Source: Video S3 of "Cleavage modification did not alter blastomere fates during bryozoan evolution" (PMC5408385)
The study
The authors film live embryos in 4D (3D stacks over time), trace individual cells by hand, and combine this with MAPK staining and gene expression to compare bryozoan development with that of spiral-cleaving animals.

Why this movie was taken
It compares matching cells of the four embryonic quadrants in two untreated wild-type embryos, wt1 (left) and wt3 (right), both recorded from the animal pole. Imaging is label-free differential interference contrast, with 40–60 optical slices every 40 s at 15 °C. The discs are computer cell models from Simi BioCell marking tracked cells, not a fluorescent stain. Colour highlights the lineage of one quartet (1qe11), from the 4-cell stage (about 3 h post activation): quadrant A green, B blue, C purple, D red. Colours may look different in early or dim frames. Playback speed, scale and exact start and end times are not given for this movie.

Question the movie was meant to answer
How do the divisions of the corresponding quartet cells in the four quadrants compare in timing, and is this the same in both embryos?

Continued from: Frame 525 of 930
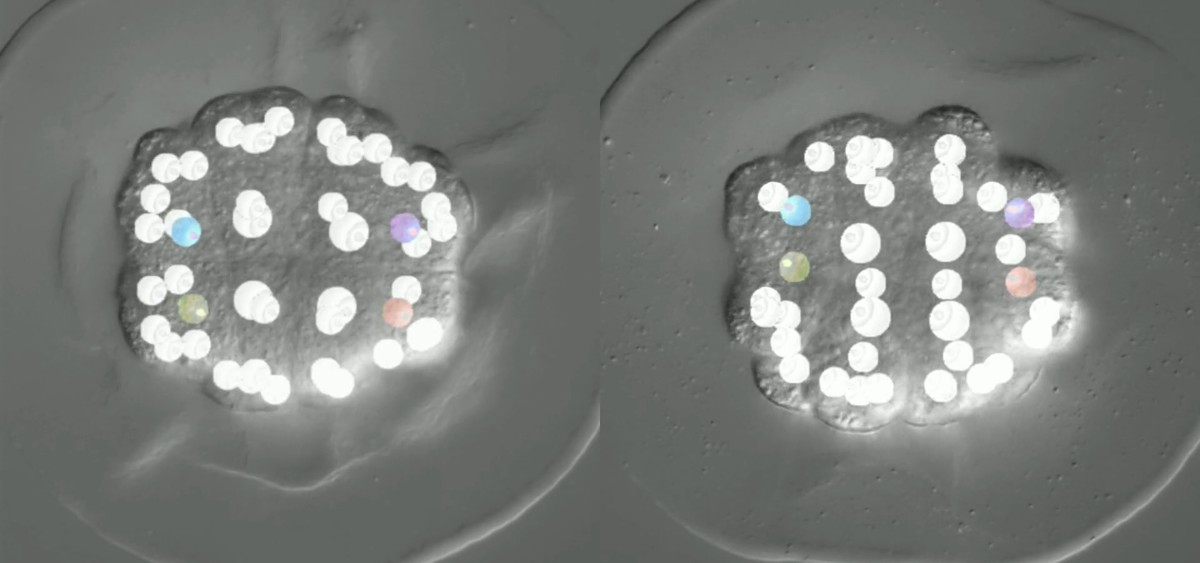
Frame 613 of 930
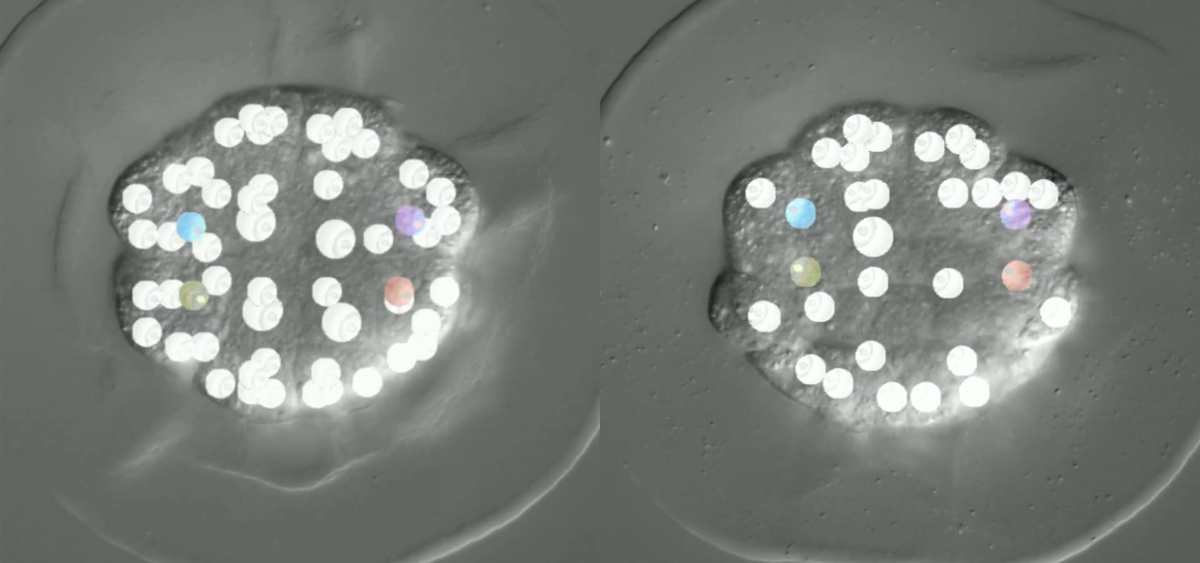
The lagging quadrants complete their marginal divisions: wt1's D and then wt3's C spread clustered marks along the edge, supporting a short delay on the C/D side. Wt1 then compacts into a smoother disc, probably as its cells return to interphase and rebuild adhesion. Divisions resume locally, with B's outer group gaining marks and the inner pairs separating.

In wt1, the pale cell that overlaps each highlighted cell in depth, probably its sister from the previous round, now divides in B, then A, then C. Each time its single mark is replaced by two on either side of the highlighted one, an inner and an outer daughter, while the highlighted mark hardly moves. The division is therefore the pale cell's, not the highlighted cell's. B precedes C by about 19 minutes and D has not followed, so the A/B lead persists here and has widened. All highlighted cells, in both embryos, remain single.

Wt3 loses marks without moving or fragmenting cells; the large inner ones vanish in D, then C, then A. Tracking probably stopped there; death or internalization can't be inferred, so its totals no longer measure division.

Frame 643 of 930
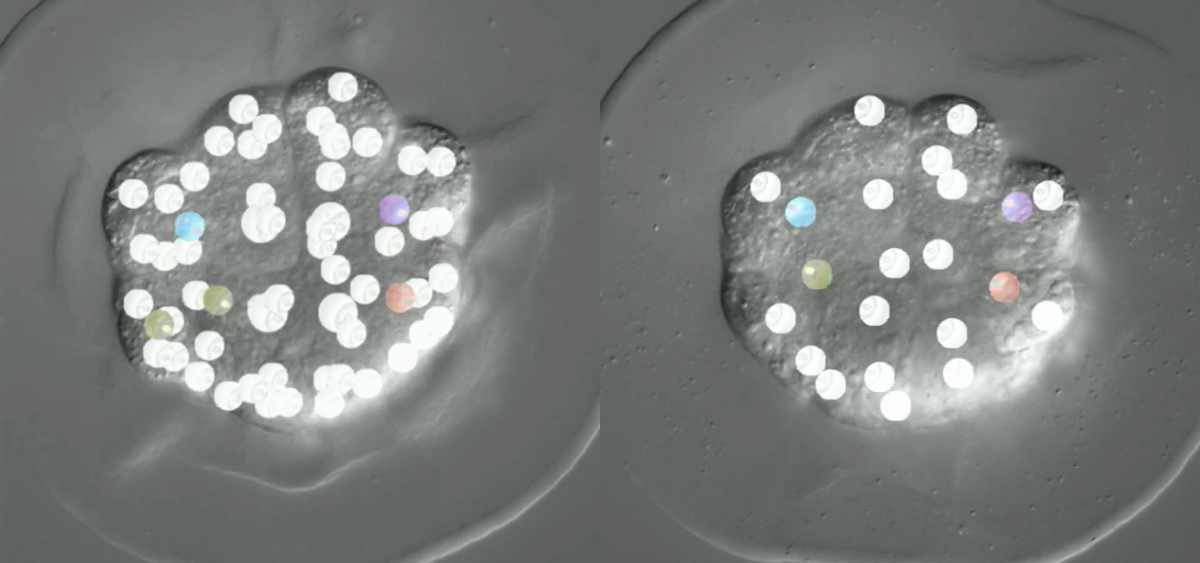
The highlighted quartet makes its first division, in wt1's A quadrant: two marks of the highlighted line now lie apart, one near the margin and one closer to the animal pole, about equally far from the mother's position. The spindle was therefore roughly radial, leaving an outer and an inner daughter. Wt1's B, C and D keep single highlighted marks, so A leads. Shortly before, the pale cell overlapping wt1's D highlighted cell divides too, completing that neighbouring set in the order B, A, C, D. That set puts D last by about 28 minutes after B, and the highlighted cell itself stays single.

In wt3, A's highlighted cell shifts inward but stays single, perhaps a prelude to division. An inner D cell there divides along the AB/CD seam before its match in A does, so the A/B lead is not general and each lineage seems to keep its own offsets.

Marginal cells bulge between deepening clefts on the B and C side in both embryos, probably mitotic rounding. Wt3 continues to lose marks without visible cell loss, including B's large inner one, consistent with tracking ending.

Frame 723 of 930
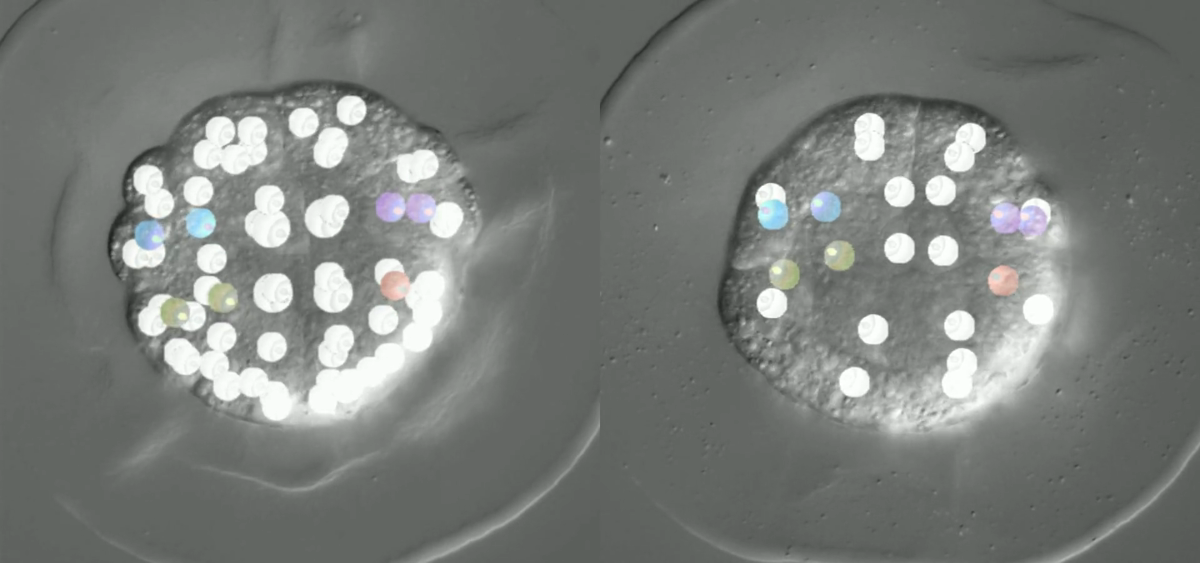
The highlighted quartet breaks its fourfold timing: A, B and C divide, while D stays undivided in both embryos. In wt1, C and then B follow A within about eight minutes; in wt3, A divides first, then B and C together about three minutes later. Wt3 runs some seven to twelve minutes behind wt1, so its early head start has been lost, yet A leads in both. D has already outlasted A by nearly an hour in wt1, many times the gap between A and C, too long for an offset inherited from second cleavage. C also divides with B, so the A/B lead doesn't explain it. D has probably lengthened its cycle through local signalling or inherited factors, though the marks can't show which.

Each dividing cell leaves an inner and an outer daughter. The B and C margins bulge around these divisions, then flatten as adhesion presumably recovers, and C's daughters draw closer together. Wt1's B margin later bulges again, probably new mitotic rounding, but its highlighted daughters have not divided again.

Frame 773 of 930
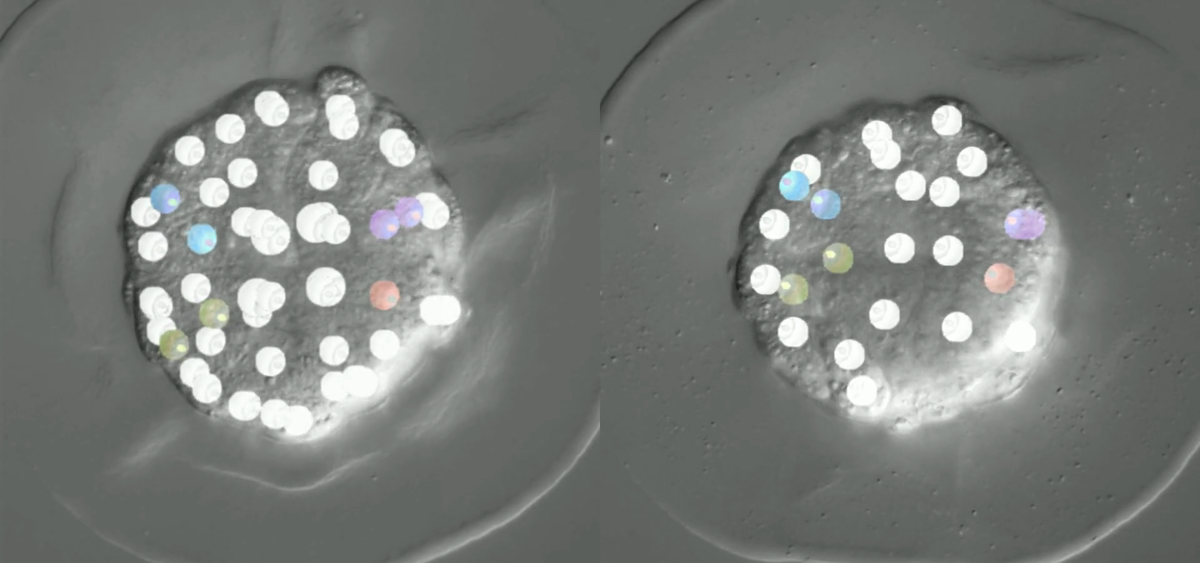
D continues to hold its highlighted cell undivided in both embryos, while the A, B and C daughters already occupy separate places. The repeated delay strengthens the case for a quadrant-specific cell cycle, though the marks can't say whether D is arrested or just slow.

Wt1's marginal pairs between A and B spread along the edge as the bulges flatten and most clefts close. The outer highlighted daughters of A and B move apart, while their inner sisters shift less, so their pairs tilt in mirror image. Neighbouring cells finishing mitosis and rebuilding contacts probably push them. Wt3 gains marginal cells on its A and B side, and its C daughters come to overlap, probably stacking in depth.

Small knobs come and go at the margin; blebbing or mitotic rounding could explain them. Wt1's D margin now also has fewer marks, but without visible cell loss this probably reflects tracking or overlap, not death.

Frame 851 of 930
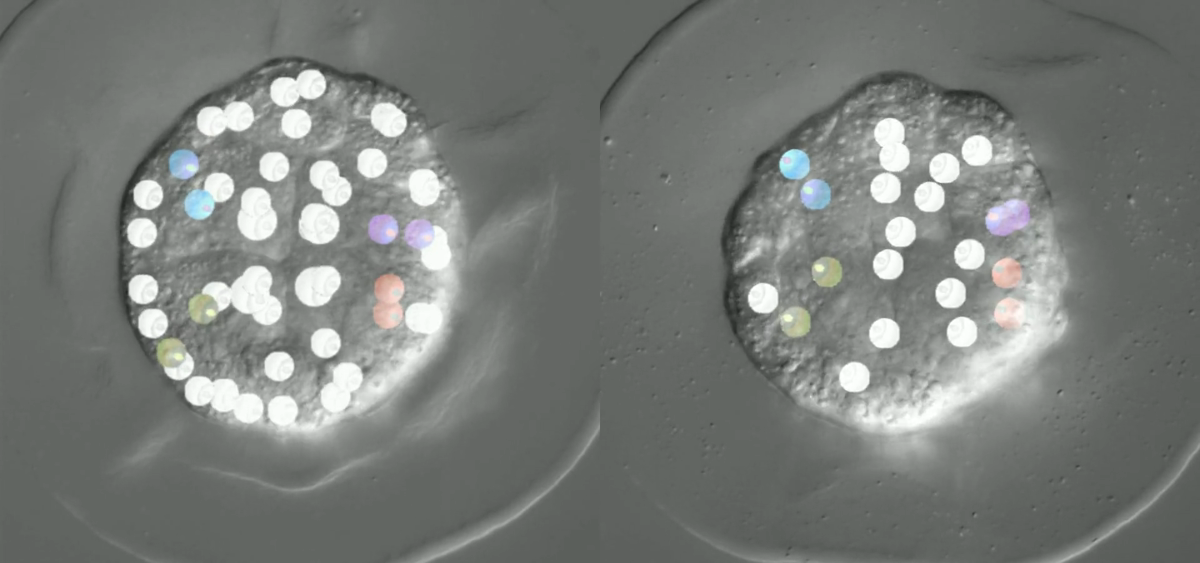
D now divides its highlighted cell, in both embryos within about a minute or two of each other, so this cell was delayed rather than arrested. It comes about 107 minutes after A in wt1 and 93 minutes after A in wt3. Counted from its birth at fifth cleavage, D's cycle lasted about 4.2 hours, against about 2.6 to 2.9 hours in A, B and C, in both embryos. That favours a reproducible quadrant-specific cycle over chance. A longer interphase before mitotic entry is probably the cause. In the snail *Ilyanassa*, first-quartet cells of the D quadrant also divide later than their counterparts (PMC2676505), and its D lineage carries a MAPK-linked organizer (PMC10730015), which makes signalling from a vegetal D-side cell an attractive guess here, but these marks can't test it.

D's daughters first lie inner and outer, radially in wt1 and more obliquely in wt3, then the pair swings until it lies roughly parallel to the AB/CD seam. The D margin bulges around the division and later smooths in wt1, so rounding and re-spreading neighbours may turn the pair. C's daughters stay radial in wt1 and overlap in wt3.

Inner C-side marks also multiply and separate in both embryos, probably local divisions. Wt3 keeps losing marginal marks while its tissue stays intact, as before.

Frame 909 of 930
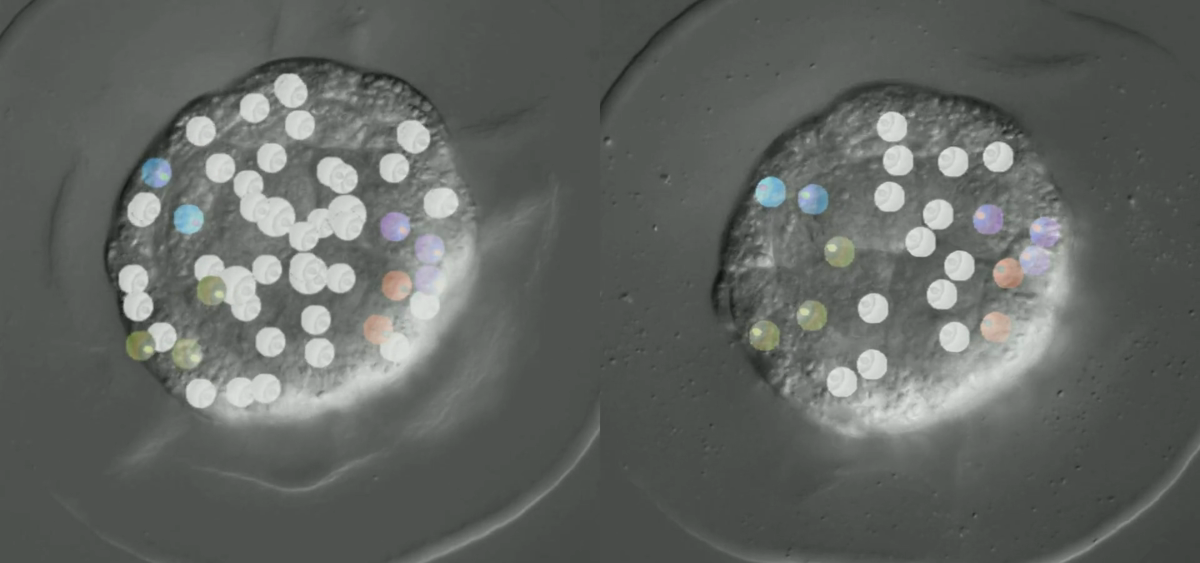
The highlighted line starts another round, and its timing now follows a different quadrant pattern: C and A gain a third cell in both embryos, while B and the late D stay at two. In wt1, C divides about 15 minutes before A; in wt3, A and C divide within a minute or two of each other, so the clear A-first order did not carry over. C's outer daughter divides along the margin in both embryos. In A the mother is the inner daughter in both embryos, because the two new cells lie on either side of its old position while the outer cell hardly moves. The two quadrants thus continue from opposite members of the pair, but each does so the same way in both embryos.

D's pause is expected, since its cells were born late, but B's cells were born at about the same time as C's, so birth time alone doesn't explain B's. It probably has a longer cycle of its own.

Near wt1's animal pole, clustered marks spread into rows, D's first, then C's and A's, with B's last. If these are divisions, D is not slow everywhere, which favours control specific to lineage as well as quadrant. Wt1's marginal mark losses again come without visible cell loss.

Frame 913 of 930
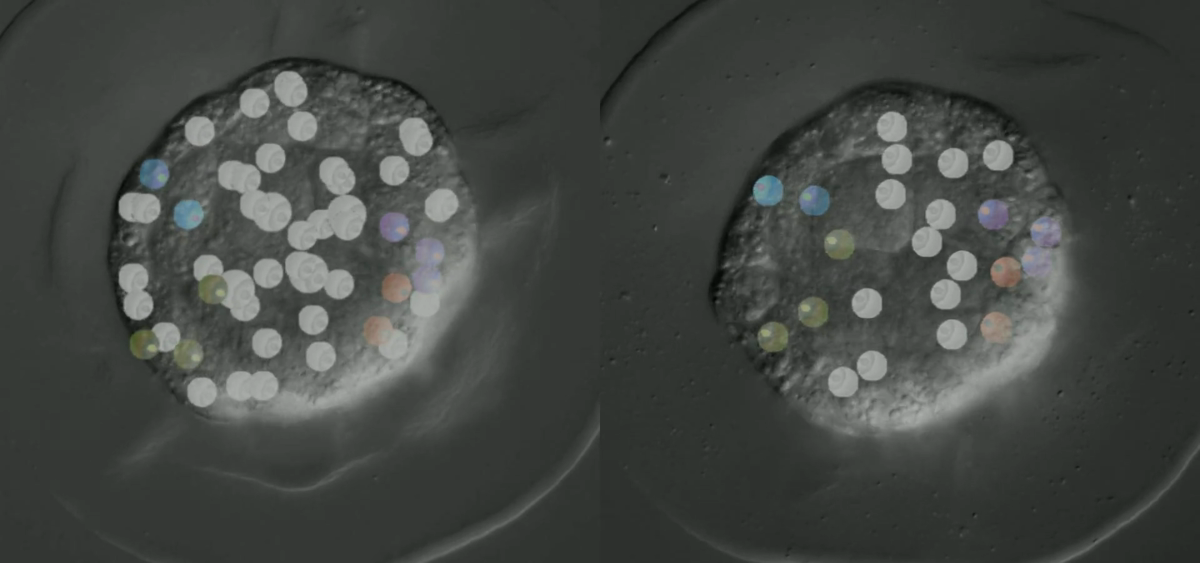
The highlighted line holds its pattern over this short stretch: C and A keep three cells in both embryos, while B and D remain at two. B's pause is therefore not broken by a slightly later division here, although the interval is too short to say how long its cycle is. The film fades as it ends, so the dimming says nothing about the embryos' health.

Elsewhere, wt1 continues to divide locally. On the margin between A and B, two nearly overlapping marks separate into an inner and an outer cell, probably recent daughters moving apart, although overlap in depth could have hidden an existing pair. A B-side cell near the animal pole also shifts toward its neighbour, without any new mark.

In wt3, the curved border of a large, smooth cell stays visible beside A's innermost highlighted cell, much as before, so there is no sign that it is rounding for mitosis. It seems to carry no mark of its own, which supports ended tracking, not cell loss.

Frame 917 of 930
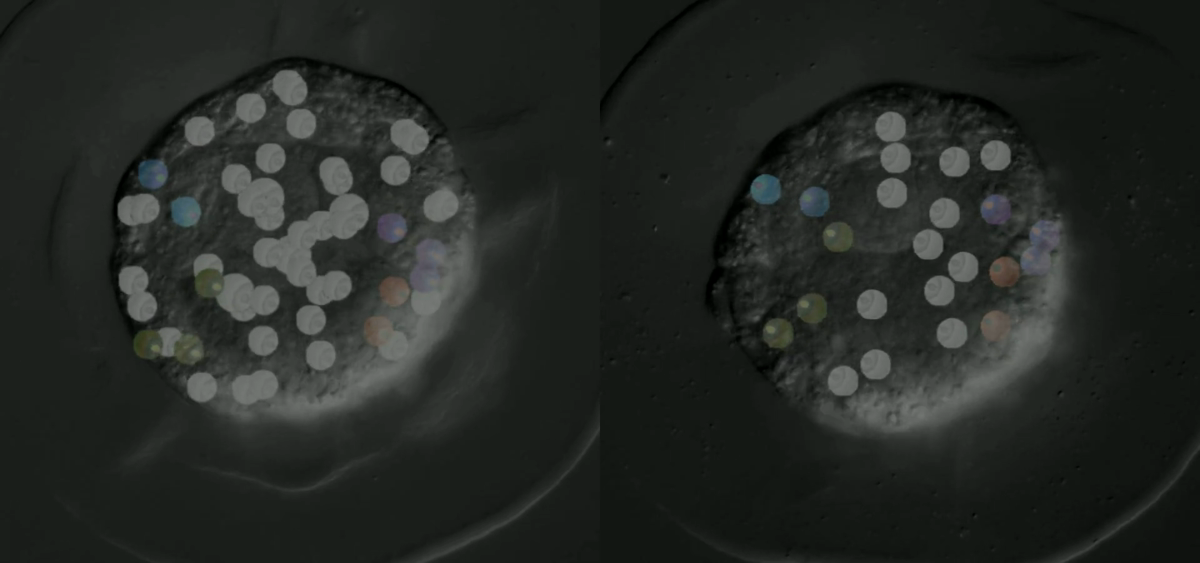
The inner cells around wt1's animal pole are dividing or drawing apart as a local wave, while the highlighted line rests. The clearest event is in A: one cell's mark is replaced by two, lying almost equally far on either side of its old position and parallel to the AB/CD seam. That symmetry fits a mitosis along that axis better than a neighbour sliding into view.

B's close pair separates as one cell moves inward, and shortly afterwards D's crowded cluster stretches into a slanting row, with one mark moving toward the animal pole. A division is likely in D, but overlap hides which cell was the mother. A and B are thus active near the pole here, so B's pause in the highlighted line is not a standstill of the whole quadrant.

C and A still have three highlighted cells in both embryos, and B and D two. Wt3's cells shift only slightly and gain no marks, and its large smooth cell shows no furrow, so rounding remains unproven.

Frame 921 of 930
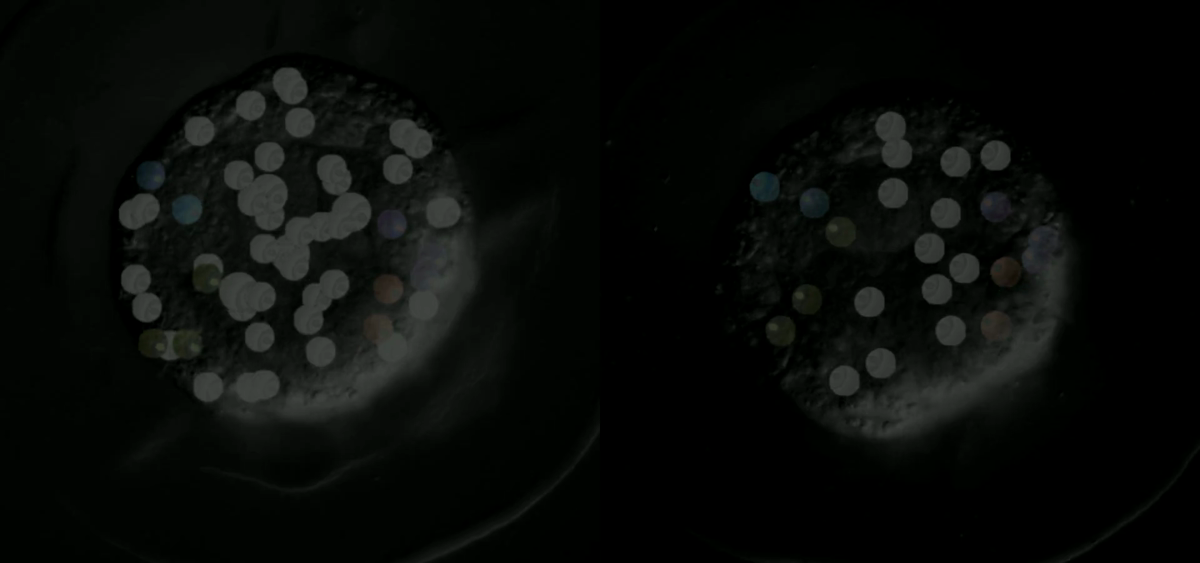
The highlighted line stays in interphase, or at least records no division: C and A still have three cells in both embryos, B and D two. B and late-born D therefore reach this point without catching up, although so short a stretch doesn't tell us when their next mitosis would come.

In wt1, two overlapping D cells on the inner side draw apart early, the outward one sliding toward a third D cell so that they form a slanting row. On C's margin, a close pair also spreads slightly along the edge. Both probably show recent sisters, or cells that had overlapped in depth, settling into their own contacts; no new mark appears, so neither is evidence of fresh mitosis.

In wt3, C's two outer highlighted cells come closer together, perhaps as neighbours push them or one shifts in depth. The large smooth cell still shows no furrow before the closing fade obscures its border, leaving its rounding unresolved.

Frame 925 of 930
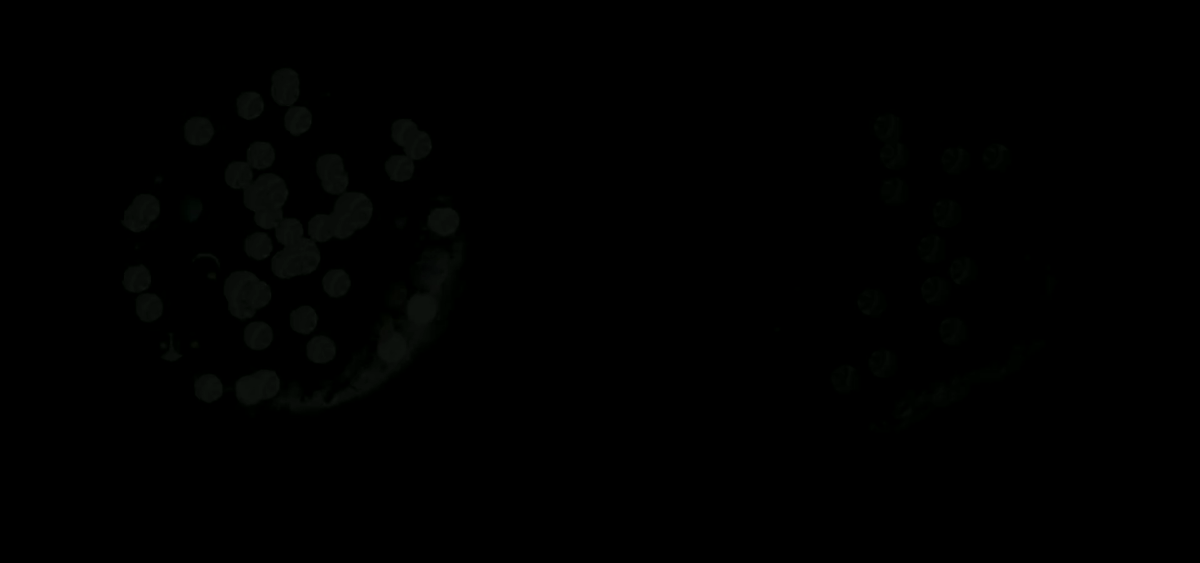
Inner cells around wt1's animal pole are still settling into new positions, but no clear new division is marked. The most polar cell of the chain running in from C moves toward the AB side, opening a gap between it and the rest of the row. Just on the D side of it, two overlapping cells change their relative positions. Recent sisters spreading their contacts, or neighbours pushing as they re-flatten, could explain both, and overlap hides which cells are sisters.

In D, the middle mark of the slanting inner row disappears while its neighbours barely move. Overlap in depth or the end of tracking is likelier than cell loss, but the tissue there is too dark to check.

Wt3's unhighlighted cells keep their number and arrangement. The fade hides most of the highlighted line, so this moment neither supports nor weakens the last readable pattern of three cells in A and C and two in B and D.

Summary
Cleavage divides the *Membranipora* egg without growth, as cells round up, divide, then adhere again. Stacks were taken every 40 s and the movie shows about one stack per frame, so 90 frames are about an hour; the 4-cell stage is at about 3 h post activation. Wt3 had just formed four blastomeres at frame 9, and wt1 reached four by 17. Both compacted by frame 55, had eight cells by about 111 and sixteen by 287. Fourth cleavage ran parallel to the AB/CD seam, giving a biradial rather than spiral array, and A and B tended to lead by a few minutes. By 395 position within the quadrant was setting cycle length: inner animal cells divided before the outer ones, which followed by 449. Mitosis then came in local waves, with clefts opening and closing at the margin. The highlighted quartet then divided unequally in time: A, B and C between about 639 and 661, D at about 798. By 909, A and C had divided again. Falling mark numbers in wt3 probably reflect ended tracking, as its tissue stayed intact.

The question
The movie answers this clearly for the main point. Matching cells do not divide together: A divides first, B and C follow within minutes, and D is much later, in both embryos. In wt1 the frames are A 639, C 647, B 651 and D 799; in wt3, A 657, B and C 661, and D 797. D therefore follows A by about 107 and 93 minutes. From their births at fifth cleavage, A, B and C took about 2.6–2.9 h and D about 4.2–4.3 h, so D was delayed, not arrested. D-quadrant delays in the first quartet are also known in the snail *Ilyanassa* (PMC2676505). The next round again agrees in pattern: A's inner and C's outer daughter divide, and B and D do not. In wt1 C precedes A by about 15 minutes; in wt3 they are nearly together. The answer is only partial for the end of B's and D's later pause, which the film cuts off, and for the cause. Two embryos also can't show normal variation.

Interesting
1. Slow timing seems specific to a lineage, not a whole quadrant. B's daughters pause although they were born with C's, while inner D cells seem to multiply (851–917). A and C also continue from opposite daughters, inner and outer, in both embryos. Cell-cycle control may combine quadrant and lineage. I am fairly sure of B's pause and of which daughters divide, less of D's crowded cells. Longer recordings with a nuclear and cell-cycle reporter would test it.

2. D's daughters begin inner and outer, radial in wt1 and oblique in wt3, then the pair swings by about 45–65° toward the AB/CD seam's direction (by 851), while wt1's C pair stays radial. Neighbours may push them, or D may have its own polarity. I am fairly sure of the swing, unsure of the cause. Membrane labelling and ablation of neighbours could separate these.

3. Wt3 leads wt1 by about five to eight minutes at third cleavage, but its highlighted A, B and C divide seven to twelve minutes after wt1's, and D divides almost together in both. Cycle lengths may vary slightly between embryos, lineage by lineage, while D's long delay is kept. Aligning the two panels differently would shift all events equally, so it can't explain the reversal. Confidence is moderate, since temperature could contribute. Sibling embryos filmed together with time stamps would test it.

